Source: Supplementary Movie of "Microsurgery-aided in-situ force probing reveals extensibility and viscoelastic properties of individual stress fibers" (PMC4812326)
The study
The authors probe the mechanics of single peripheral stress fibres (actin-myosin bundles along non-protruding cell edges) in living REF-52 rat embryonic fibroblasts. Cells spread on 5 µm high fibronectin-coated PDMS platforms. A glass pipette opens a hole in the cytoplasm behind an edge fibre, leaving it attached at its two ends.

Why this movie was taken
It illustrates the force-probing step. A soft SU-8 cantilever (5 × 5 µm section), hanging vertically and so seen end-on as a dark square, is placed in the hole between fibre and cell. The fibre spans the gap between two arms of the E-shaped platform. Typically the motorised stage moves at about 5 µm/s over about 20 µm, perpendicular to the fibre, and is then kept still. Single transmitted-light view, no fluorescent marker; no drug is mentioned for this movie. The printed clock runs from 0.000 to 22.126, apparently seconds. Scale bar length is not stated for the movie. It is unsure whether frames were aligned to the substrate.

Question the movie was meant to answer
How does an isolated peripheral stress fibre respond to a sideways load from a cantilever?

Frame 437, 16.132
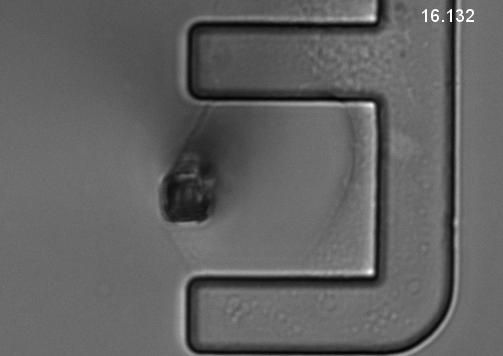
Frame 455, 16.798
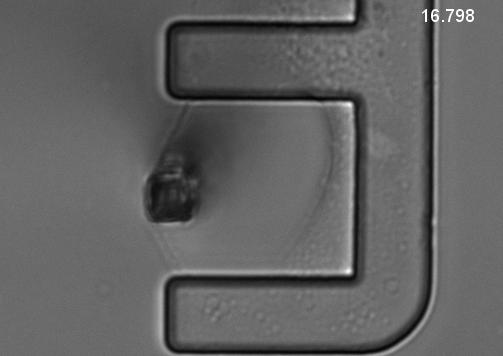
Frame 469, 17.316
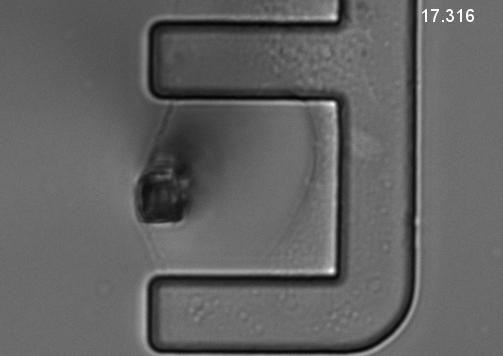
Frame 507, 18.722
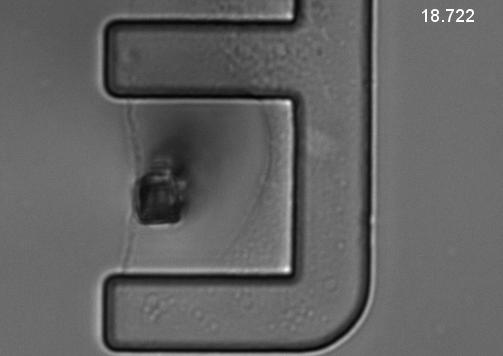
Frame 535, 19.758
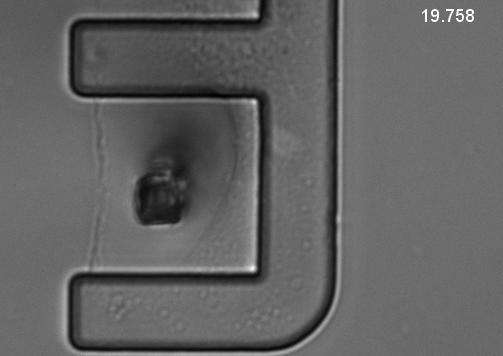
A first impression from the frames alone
The fibre loses measurable tension while still bent and too long, then takes up the slack within about a second. Seen: the tip is back at its rest position by about 17.5 s although the outward V keeps some two thirds of its greatest depth and the fibre is about 3-4% too long. Its longer upper stretch then looks curved (frame 479), yet by 18.1-18.4 s the fibre is nearly straight. Established: stress fibres carry myosin tension and show viscoelastic behaviour. Inference: the bundle, or its ends, was lengthened enough to exhaust its prestress, and the span then shortened against almost no load. Delayed elastic recoil, fast low-load myosin shortening, or slack drawn in over the arms could each do this. A stress fibre passing briefly through zero tension and retightening itself is not predicted by the background.

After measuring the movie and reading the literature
Stretched stress fibre goes slack when let back
In one stretch-and-return of one stress fibre in a living fibroblast, the fibre lost at least about nine tenths of its starting tension while still about 3% too long, then shortened within about half a second without a detected return of that tension.

What cannot be tested comes first: there is one fibre, one return, no cantilever calibration and no control movie. Cause and generality stay open.

A stress fibre is normally under tension, so a probe that bends it sideways should feel a pull as long as the bend lasts. Here it does so on the way out, but not on the whole way back. I tracked the stage, the tip and both free stretches in a frame fixed to the platform. The tip is back at its free position by frame 475 (17.5 s), while the fibre is still 2.9-3.4% too long. At equal bend angles the tip was pushed 24-40 px during loading and 0 ± 1 px on return. Whatever free position is assumed, tension is below about a tenth of its starting value. The upper stretch also grows an outward curve. A second test is only partly in favour: stage jitter reaches the tip much less than on the loaded return, but is not lost, so a small residual tension or sticky link is possible.

Most of the excess length then goes in 0.44 s, at 5.5-6.9% per second. The rest, under 1%, goes only by about 20.6 s, after the fibre has let go of the probe. The straight look at 18.1-18.4 s is partly the probe's doing: the fibre is stuck to it and is next pulled into an inward V. Force during that pull is small, with the best baselines well below the first stretch, but close to the noise. Retightening was therefore not observed.

The likeliest reason, inferred and untested, is internal friction: the bundle lengthened and could not shorten as fast as the stage returned. A viscoelastic model fitted to this fibre's own stretch and hold predicts 21-34 px·k where about zero is measured, though length in the hold is uncertain. Against reading much into this, two of the authors' six published parameter sets do reach zero tension on this history. Myosin shortening and slack drawn in over the arms remain possible; Y27632 fibres also regain length.

The paper describes the recovered shape and the sticky overshoot but plots no return force in any figure. Loss of prestress after stretch-unstretch is known in whole cells (PMC2917357). What is left is a single-fibre example, caught during the return, in 1 of 1 event.

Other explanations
1. Moved rest position or SU-8 creep: tip returns to its precontact position and stays; gap is 24-40 px against wander of at most ~3 px. <3%.
2. Adhesion faking zero force: adhesion is seen, but the net pull of the two stretches still acts on the tip. It does explain continued contact and the early 'straight' look. ~5%.
3. Out-of-plane fibre: lower stretch is defocused under load. Tilt hides length, not a 24-40 px force. ~5%.
4. Source of the later shortening (given slack): passive recoil, myosin at low load, or slack drawn in over the arms, roughly 55:25:20. Y27632 fibres also recover (source paper), favouring recoil. Visible ends partly shift back (upper x 97, 86, 92; lower 94, 80, 86 px), in part the line's slope. No test possible here.
5. Fluidisation (prestress erased, not only viscous lag): ~25%; needs a calibrated re-stretch.

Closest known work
Nearest opened: PMC2917357, whole smooth-muscle cells, n = 9: after a 4 s, 10% stretch-unstretch, contractile moment drops 70% and recovers to 60% of baseline in 300 s. Same: prestress lost after a transient stretch. Left as new: seen in a single living fibre, during the return, with residual length and curvature.
PMC4812326 (source, opened): same method; recovery of shape only.
PMC9101353 (opened): peripheral fibres under substrate compression, Maxwell-like, ~300 s, no buckling; cites Costa 2002 (not opened) for buckling under fast compression.
PMC4559901 (opened): laser-cut fibres retract viscoelastically; headless myosin IIA speeds retraction, read as less internal friction. Supports dissipation; no stretch.
PMC2946376 (search result only): muscle slack test, analogy.

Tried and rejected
Tests that came out against or weak: stage jitter decoupling is partial and filter-dependent (gain up to 0.44, r up to 0.68), weaker than my first filter suggested; inward re-stretch tension changes sign with the worst baseline; two of six published models predict slack.
Model fits: one Maxwell arm fitted to everything has rms 4.7; two arms on stretch and hold predict 27 px·k at frame 475.
Lower stretch in the hold: first version interpolated; bright-line retracking lowers hold strain from 16 to 12% (9% with chord), but its shifts hit the search edge, so hold strain is only 9-16% and model misfit is soft. It does not alter frames 472-514.
Tension near straight shape (frames 488-500) is undefined and not used. Not runnable: cantilever calibration, drug or labelled controls, other return speeds, a second fibre. Searches gave no closer open paper.

